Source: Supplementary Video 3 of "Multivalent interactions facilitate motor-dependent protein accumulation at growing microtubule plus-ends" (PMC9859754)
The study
The authors rebuild the fission yeast (Schizosaccharomyces pombe) microtubule end-tracking system from purified proteins: Mal3 (EB homologue), Tea2 (kinesin-7 motor) and Tip1 (CLIP-170 homologue, the motor's cargo). They compare its behaviour with and without a crowding agent. There are no cells.

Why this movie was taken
It tests the three proteins on a short GMPCPP-stabilised microtubule seed, with no soluble tubulin, in 5% PEG-35k as crowding agent. The seed is held on the glass by biotin-neutravidin. Tip1 carries GFP; seeds are described as labelled with a far-red dye (HyLite 647). The colour key is not given: magenta is probably the seed and cyan probably Tip1:GFP. Single panel, fluorescence (TIRF) microscopy. The printed clock runs from 00:00 to 10:27, apparently min:s, over 446 frames (about 1.4 s apart). Scale bar 5 µm.

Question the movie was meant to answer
Under crowding, does Tip1:GFP associate with a fixed, non-growing seed, and how does its distribution along the seed change over time?

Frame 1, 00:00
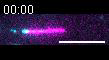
Three purified fission yeast proteins are being tested on a single microtubule seed. In cells and in earlier reconstitutions, Mal3 binds the lattice and prefers growing ends, while the kinesin Tea2 walks toward the plus end carrying Tip1, with Mal3 helping to load the motor onto the microtubule. Here GMPCPP, which is hydrolysed very slowly, keeps the seed from depolymerising, and without free tubulin it cannot grow. Any Tip1 gathered at an end must therefore be held there by motor delivery, binding or protein-protein cohesion, not by a growing cap. PEG excludes volume and favours weak multivalent contacts, so the experiment asks whether the proteins assemble into a denser body on a static lattice.

Tip1 is already strongly polarised as recording begins, assuming the two signals are assigned as expected. It forms a compact, bright cluster, about half a micrometre wide, overlapping one end of the roughly 4.3 µm seed. Much fainter Tip1 lies along the lattice, including a patch nearly 2 µm from the cluster, and thins toward the opposite end. The cluster end is probably the plus end, supplied by Tea2, but one frame shows neither polarity nor transport. A small Tip1 patch also lies over 1 µm beyond the cluster, in line with the seed but with no seed beneath it. In the companion movie of a gliding seed (Supplementary Video 4), the trailing, Tip1-bearing end leaves such spots on the glass, so this patch may be an earlier deposit.

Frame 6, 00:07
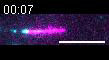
Tip1 is already moving along the seed. The fainter patch on the lattice shifts by roughly 0.3 µm toward the cluster over these seven seconds, about 0.05 µm per second, as expected for a small load of Tip1 carried by Tea2. If Tea2 is the carrier, its plus-end-directed walking makes the cluster end the plus end. The step is short and the patch faint, so this first glimpse of transport needs a longer run to confirm it.

The dense cluster itself stays on the same end, with no net change in size or brightness beyond frame-to-frame flicker. That fits cargo that has reached the end of its track and is retained there, although stillness alone does not separate slow exchange from balanced arrival and loss.

The smaller Tip1 patch beyond the end also keeps its position and does not merge with the cluster. That weakens the idea of freely drifting material and favours something attached to the glass. The seed keeps its length, as expected for GMPCPP lattice without free tubulin.

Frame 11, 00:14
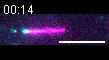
Tip1 continues to arrive along the lattice. The faint patch followed since the start has come up against the inner side of the cluster, and more faint Tip1 follows it, so the seed next to the cluster now carries a continuous Tip1-bearing stretch. This is directed movement toward one end, the pattern expected of Tea2 transport, though Tea2 itself is not labelled.

The cluster holds its position, and its gain over these seven seconds is too small to separate from flicker. In other work without a crowder, EB proteins such as Mal3 stay on the microtubule for considerably less than a second at a time (PMC3368265), so this assembly outlasts many individual Mal3 contacts. Tip1 could be held by many weak contacts within a dense cluster, or replaced by incoming Tip1 as fast as it leaves; bleaching a spot would separate these.

The smaller patch beyond the end stays put and does not fuse with the cluster, further support for its being stuck to the glass. The seed keeps its length.

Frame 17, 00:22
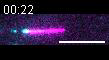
Tip1 is slowly building up at the seed end. The change over these eight seconds is hard to see, but the cluster's signal is now about a tenth above its starting level, a steady creep rather than a jump. Arrival therefore slightly outpaces loss.

The supply is visible on the paler lattice beside the cluster. Faint Tip1 there keeps moving toward the cluster at roughly 0.05-0.1 µm per second, so most of this pallor is Tip1 in transit, more crowded closer to the end, as expected if motors land along the seed and add up as they walk. Some blur from the bright cluster may add to it.

The opposite end still gathers no Tip1, which argues against a general stickiness of exposed microtubule ends under crowding. With directed movement toward the other end, one-sided gathering is best explained by motor delivery, probably by Tea2 walking to the plus end. The separate patch keeps its distance and the seed keeps its length.

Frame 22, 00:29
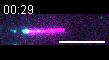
Tip1 keeps accumulating slowly at the same seed end. Over the first half minute the cluster has gained roughly an eighth in signal and become very slightly wider, a change that disappears into flicker between neighbouring frames but adds up.

Faint streams of Tip1 continue along the lattice toward the cluster. At their pace, about 0.05-0.1 µm per second, Tip1 landing at the far end would need roughly 45-90 seconds to walk the whole seed, so the load now arriving was mostly picked up nearer the cluster or before recording began. Delivery is thus still active and in small units, each modest compared with the cluster. The cluster gains material without obviously shedding it, which suggests retention by protein contacts at the end of the track, although direct capture from solution could also contribute.

The separate patch stays in place, and the seed length is unchanged.

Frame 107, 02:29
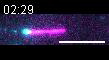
Tip1 has accumulated steadily at the seed end over these two minutes. The cluster's signal is about a third higher than at 00:29 and its width across the seed has grown from about 0.6 to 0.8 µm, with gain continuing to the end of the interval rather than levelling off. Net addition is outpacing loss and bleaching.

The source can be seen. Faint Tip1 patches travel along the lattice into the cluster, for example around 00:55-01:10 and 01:56-02:22, covering up to about 2 µm at roughly 0.07-0.1 µm per second and always in the same direction. That is the behaviour expected of Tip1 carried by Tea2 toward the plus end. Direct recruitment from solution could add to it.

The cluster broadens sideways around the end, while the opposite end remains free of accumulation. Tip1 at that distance from the lattice is probably held by protein-protein contacts, and the rounding would suit a cohesive, possibly liquid-like condensate. A brighter spot also looks wider near the resolution limit, so shape alone cannot prove this.

The separate patch has dimmed in place, through bleaching or Tip1 loss; nothing shows its material moving to the cluster.

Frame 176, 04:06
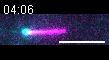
A large load of Tip1 walks into the cluster. From about 03:07 a bright Tip1 patch travels from beyond the middle of the seed to the cluster, a little over 2 µm in some 40 seconds, about 0.06 µm per second, brightening and lengthening as it nears the end before it merges. This is the clearest view yet of directed delivery, and it fits Tea2 carrying Tip1 toward the plus end and collecting more on the way, perhaps as several cargoes catch up with one another.

The cluster continues to grow, more slowly than before: its signal rises by about a tenth over these 97 seconds and its width reaches about 0.9 µm. Arrival still exceeds loss and bleaching, although the bright centre is near display saturation and Tip1 piling up away from the glass would be under-reported in TIRF.

The separate patch has faded in place to well under half its starting contrast, while the cluster, under the same illumination, has brightened. If bleaching caused the fading, the incoming Tip1 more than replaces bleached molecules in the cluster; if the patch simply shed Tip1, the seed end retains it better. The opposite end remains free of accumulation, and the seed keeps its length.

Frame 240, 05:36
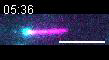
Tip1 keeps building up at the same seed end. Over these 90 seconds the cluster's signal rises by nearly a fifth and its width grows from about 0.9 to just over 1 µm, so the slower gain before 04:06 was not a plateau. The cluster enlarges on all sides of the seed end, well beyond the width of a microtubule, so new Tip1 is joining protein already there rather than only filling lattice sites.

Delivery continues along the lattice. Tip1 patches still move toward the cluster, and a brighter stretch reaches it around 05:00. Arrival therefore still outruns loss and bleaching, and the assembly has not reached a size at which the two balance. Direct capture from solution onto a larger surface may also help.

The incoming Tip1 does not build an obviously lengthening queue or coat the far part of the seed; it is absorbed into the cluster. Cohesion within the cluster could help confine it, while transport keeps returning Tip1 to the end. The separate patch survives only as a faint trace, the opposite end gathers no Tip1, and the seed keeps its length.

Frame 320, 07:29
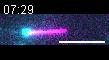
Tip1 is still being carried into a growing cluster. Over almost two more minutes its signal rises by about a tenth, and it grows a little both across the seed and back along the lattice. Distinct Tip1 patches travel toward it, notably from about 06:33 to 07:00, and another sets out around 07:10, each at roughly 0.06 µm per second. Delivery on this static track has therefore gone on for more than seven minutes without free tubulin.

The system makes no second stationary Tip1 cluster, either along the lattice or at the opposite end. Patches that form on the lattice move on and are absorbed. If crowding alone let assemblies settle anywhere on the microtubule, more sites would be expected by now. A single stable site fits Tea2 sweeping Tip1 to one end, with the existing cluster capturing material before it can build up elsewhere.

The separate patch is now little more than background, while the end-bound cluster brightens under the same illumination, as expected if only the cluster is being resupplied.

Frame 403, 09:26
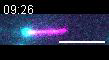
Tip1 accumulation slows but does not stop. Over these two minutes the cluster's signal rises by only about a twentieth and its width goes from about 1.1 to 1.2 µm, less than in earlier intervals of similar length. Loss and bleaching may be catching up with supply, although a saturated centre and growth away from the glass would also hide part of the gain. Faint Tip1 patches still travel in, for example around 08:32-08:50, at about 0.07-0.08 µm per second. The Tip1-rich segment just inside the cluster does not lengthen clearly, so incoming material is still absorbed rather than queued.

The seed was polymerised with GMPCPP, so its lattice should have much the same nucleotide state along its length, and in other work EB proteins bind GMPCPP lattice considerably less strongly than the GTPγS lattice that mimics growing ends (PMC3368265). A local patch of preferred Mal3 sites therefore cannot easily explain why Tip1 gathers at one end; directed delivery, followed by retention through protein contacts, is the simpler account.

Some Tip1 signal also lies away from the seed, at the edge of the field. It is probably material on the glass or a neighbouring assembly, so Tip1 accumulation may not strictly require this microtubule, although its origin is cut off from view.

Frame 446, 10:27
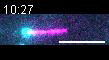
Tip1 ends the recording in one large, rounded cluster on the same seed end, still growing slightly: over this last minute its signal rises by about a twentieth. Movement along the lattice is now only weakly resolved, partly because the glow of the cluster covers the nearest segment, so it is uncertain how much of this late gain is still delivered by transport.

Over the whole movie, under crowding, Tip1 associates with a seed that does not grow, moves along it toward one end and accumulates there for ten minutes. The cluster more than doubles in width, from about 0.5 to 1.25 µm, growing more slowly later, without coating the whole lattice or forming at the other end. Growth of the microtubule is therefore not needed either to bring Tip1 to an end or to keep it there. Plus-end-directed delivery by Tea2, followed by cohesion within a condensate, is the simplest explanation. Directed Tip1 transport is seen; the motor responsible, the polarity of the seed and exchange within the cluster are not shown directly. Omitting Tea2 or PEG, and bleaching the cluster, would test its parts.

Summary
Tip1 travels along a microtubule that cannot grow and builds up at one of its ends. In other work Tea2 walks toward the plus end carrying Tip1, with Mal3 helping it load. Here Tip1 already forms a small cluster on one end of the roughly 4.3 µm seed at 00:00, with fainter Tip1 on the lattice. Throughout most of the movie faint Tip1 patches move along the seed into this cluster, always in the same direction and mostly at 0.05-0.1 µm per second; the clearest takes about 40 seconds from 03:07 to cover a little over 2 µm. The cluster grows for the whole recording, from about 0.5 µm across to 0.8 µm at 02:29, just over 1 µm at 05:36 and about 1.25 µm at 10:27, more slowly late on. There is no early plateau. The opposite end never gathers Tip1 and the seed neither grows nor clearly shortens. The simplest account is Tea2 delivery followed by retention through weak protein contacts favoured by PEG.

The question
Largely answered. Assuming the expected signal assignment, Tip1 associates with a static seed under crowding: its cluster overlaps one end at 00:00 and remains there at 10:27. Its distribution stays strongly one-sided and becomes more so, because Tip1 moves along the lattice and collects at that end without coating the seed. The lattice near the cluster carries sparse Tip1 in transit. The movie does not label Tea2, show which end is plus, or show whether the cluster is liquid. If Tea2 is the carrier, the direction of travel makes the cluster end the plus end. With no crowder-free comparison, it cannot show that PEG is required.

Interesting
First, Tip1 spreads sideways far beyond the microtubule's width, to more than twice the starting width. This suggests Tip1 adds to existing protein rather than filling lattice sites, as a condensate would. I am fairly confident, since brightening of a near-resolution spot would have to be enormous to look this wide, but glow from a body extending away from the glass contributes. In other work the budding yeast relatives of Mal3 and Tip1 form liquid-like droplets (PMC9859758). Unsaturated intensity profiles, bleaching part of the cluster and omitting PEG would test it.

Second, the Tip1 patch over 1 µm beyond the cluster lies in line with the seed. In Supplementary Video 4 an unattached seed glides at about 0.045 µm per second and leaves Tip1 spots on the glass behind its Tip1-bearing end. This patch may be such a deposit, left before the seed was held fast; confidence is moderate, because its origin precedes the movie. The seed itself shifts by only about 0.2 µm here, and the patch shifts similarly, so that is mostly stage drift. Recording from the moment the proteins are added would test it.

Third, Tip1 haze around the seed roughly doubles over ten minutes while the seed's own signal stays steady, so far-red bleaching is not the cause. Tip1 adsorbing to the glass or assemblies settling from solution are possible; confidence is low. A seed-free control would test it. The abrupt local step near 05:20 is probably a video effect, but the growth of the haze and of the cluster is gradual.

